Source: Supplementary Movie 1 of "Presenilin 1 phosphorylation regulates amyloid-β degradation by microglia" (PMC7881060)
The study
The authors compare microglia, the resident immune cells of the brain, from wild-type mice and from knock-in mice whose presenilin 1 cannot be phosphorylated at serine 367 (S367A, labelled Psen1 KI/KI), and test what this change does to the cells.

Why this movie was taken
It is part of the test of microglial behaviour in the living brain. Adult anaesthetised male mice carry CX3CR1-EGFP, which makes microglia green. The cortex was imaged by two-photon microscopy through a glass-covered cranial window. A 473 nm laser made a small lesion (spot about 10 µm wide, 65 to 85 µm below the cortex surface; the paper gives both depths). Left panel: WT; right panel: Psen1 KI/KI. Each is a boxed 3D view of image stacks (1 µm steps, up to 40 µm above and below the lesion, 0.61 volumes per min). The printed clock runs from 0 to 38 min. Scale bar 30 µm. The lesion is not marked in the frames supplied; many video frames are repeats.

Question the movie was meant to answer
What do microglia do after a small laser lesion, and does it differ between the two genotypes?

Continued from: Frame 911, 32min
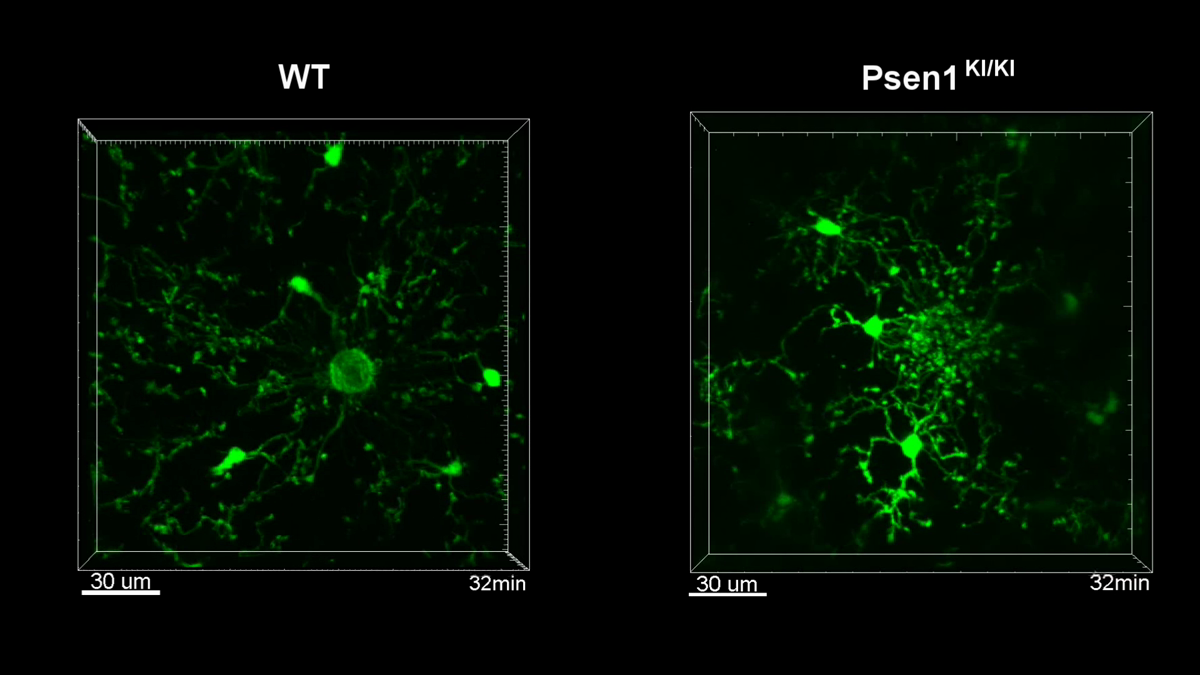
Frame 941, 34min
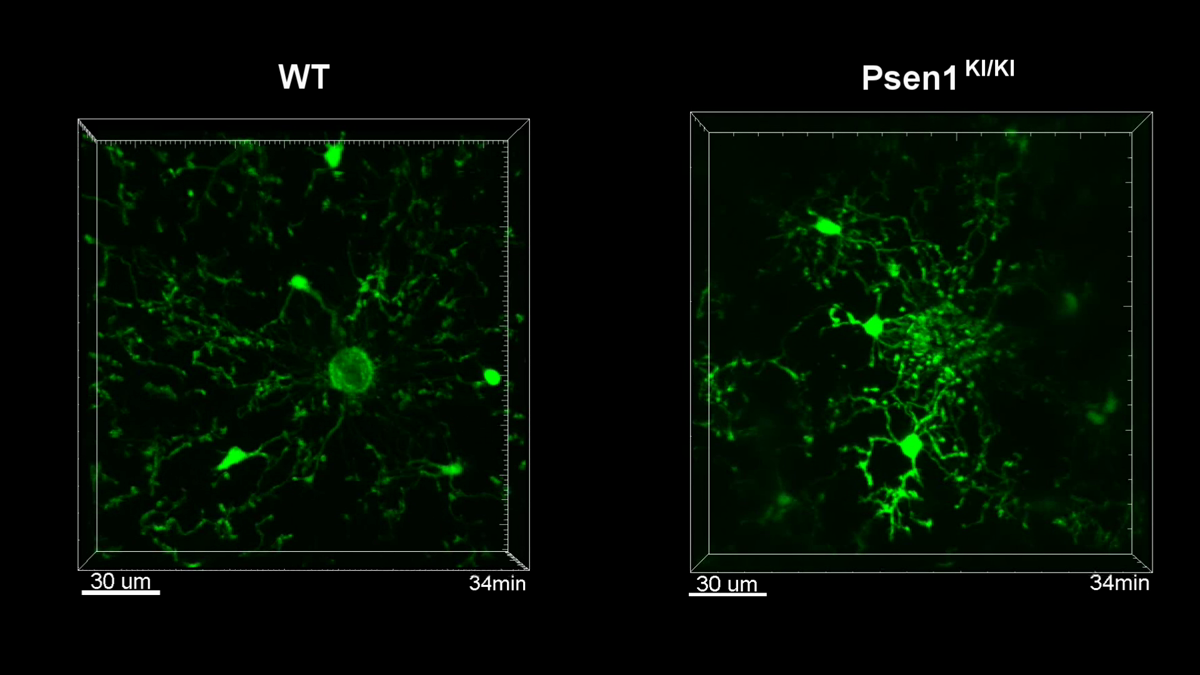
WT microglia maintain their barrier, with the shell still about 18 µm across and both the nearest cell's arm and the lower neighbour's process attached. In the single volume step of this interval, the outer arbors look sparser and more stringy while several somata change outline together, one of them stretched sideways. Tissue motion or a small depth shift explains such a shared change better than cells withdrawing. The enclosure has held its size for over 20 minutes, but its centre, as bright as its rim at 18 to 20 minutes, is now only about 70% as bright. The tips are probably thinning over the core and gathering around it.

Knock-in microglia still remodel locally. In the upper patch beside the middle cell, separate swellings blend into finer, closer texture as the crowded front shifts 1 to 2 µm inward, and short threads fan out on its far side, as if more tips were meeting around a common centre. This is slight local gathering; the patch stays near 45 µm across with a loose border and no closed shell. The lower cell keeps its far-side bush, so its arbor remains only partly committed to the site.

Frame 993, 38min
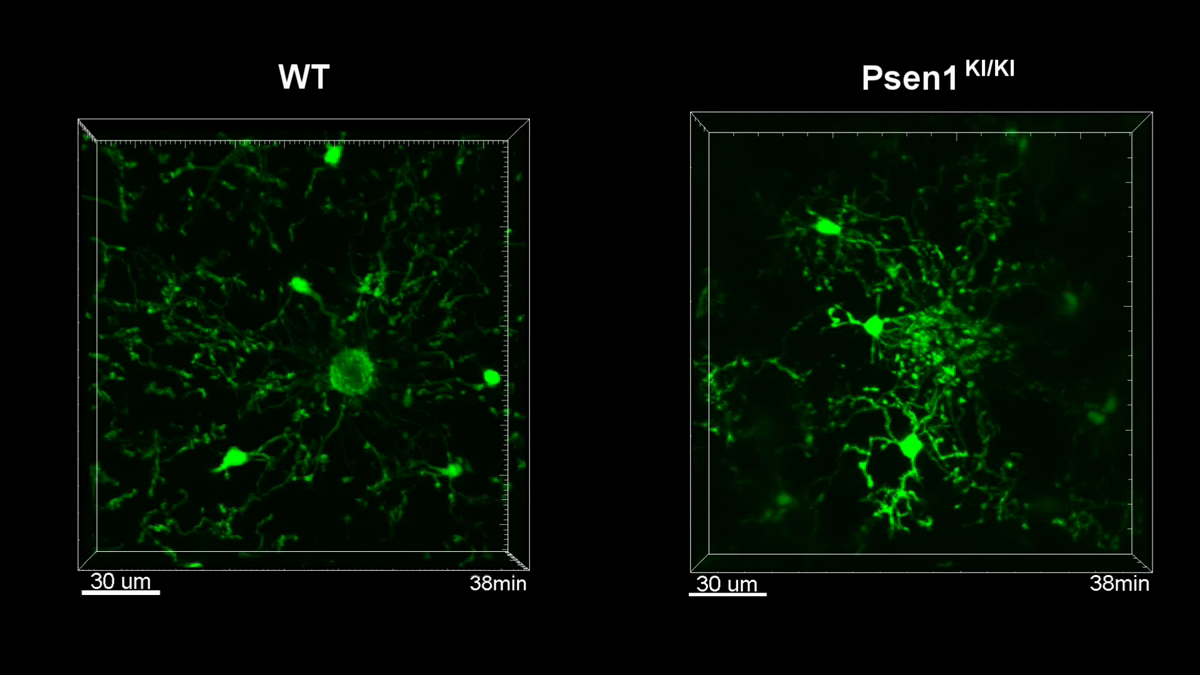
WT microglia end the recording still holding the probable lesion behind a closed shell, unchanged near 18 µm. In the single volume step of this interval, between 36 and 37 min, the shell's surface becomes patchier, with a dim centre inside a bright rim. The nearest cell keeps its arm attached and also keeps its side branch, which bypasses the shell, so even this cell has not committed its whole arbor to the barrier. The stretched outlying soma is compact again, supporting motion as the cause at 34 min.

Knock-in microglia remain active but do not enclose a core. Fine threads in the upper patch break back into bright swellings, but the tips there stay as dense as at 34 min, so the slight gathering has held. The lower cell's lesion-side branches become more continuous, and its far-side bush persists. Directed growth without S367 phosphorylation is therefore evident, but a compact shell is absent by 38 min. With one lesion per genotype, impaired enclosure is possible, but lesion geometry remains an alternative.

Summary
Microglia tile the cortex with branched arbors. After damage they redirect process tips toward it while their somata stay put. In other work leaked nucleotides drive this, and P2Y12 is needed for rapid convergence [PMC7769883].

At 0 min both genotypes are ramified without convergence. By 4 min, WT tips from several cells ring a gap that is probably the lesion. The front moves in at about 2.5 µm per minute: the crowd is about 45 µm across at 6 min, 30 µm at 8 min and 18 µm at 10 min, then holds as a closed shell until 38 min, fed by radial arms. Late on, its centre dims relative to its rim.

Knock-in arbors also redirect from the first minutes, toward one point in the dark space beside the middle cell, but the front creeps at about 0.5 to 1 µm per minute. Opposing tips fill that space only at about 25 min, and inward motion then falls to a fraction of its earlier rate. They leave a loose patch roughly 45 µm across, never a closed shell.

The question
Partly. WT microglia clearly send processes to the probable lesion and enclose it within 10 min. Knock-in microglia also respond: tips approach a shared centre from several sides and the middle cell loses over half its far-side branch area, so S367 phosphorylation is not required for directed growth.

In this pair the knock-in response is about three to five times slower, broader and unclosed. In other work, microglia lacking P2Y12 likewise move toward a laser injury but pause short of it [PMC7769883]; weaker nucleotide sensing is one guess here, untested by this movie. One lesion per genotype, unmarked and with different surrounding cells and possibly different size or depth, cannot attribute the difference to genotype. Matched lesions in several mice are needed.

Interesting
1. The WT front stops at about 18 µm, wider than the 10 µm laser spot. Between 20 and 35 min the shell's centre falls from as bright as its rim to about 70% of it. Microglia may halt at the edge of damaged tissue, or when packed tips block one another, then thin over the core. The stall is certain, its cause unknown. Vary laser power, label dying cells with propidium iodide and see whether shell size follows the damage.

2. Knock-in neighbours commit unequally: the middle cell's far side thins by more than half, mostly within 20 min. The lower cell's lateral bush thins by nearly half, yet its far-side bush is undiminished at 38 min. Each cell may balance defence against surveillance according to distance from damage. I am fairly sure of the difference, less of its cause. Trace whole arbors in 3D around lesions at set distances.

3. The WT two-lobed body has almost no branches and never visibly joins in. It shrinks from 12 min and is gone by about 18, as does another soma at the same end of the sampled depths, so depth drift is the likely reason. Its missing arbor may simply lie beyond the volume. Otherwise it could be a perivascular macrophage or an unresponsive microglia; its identity is a guess. Image deeper and shallower, label vessels, then stain the same cell for CD206 and P2Y12.

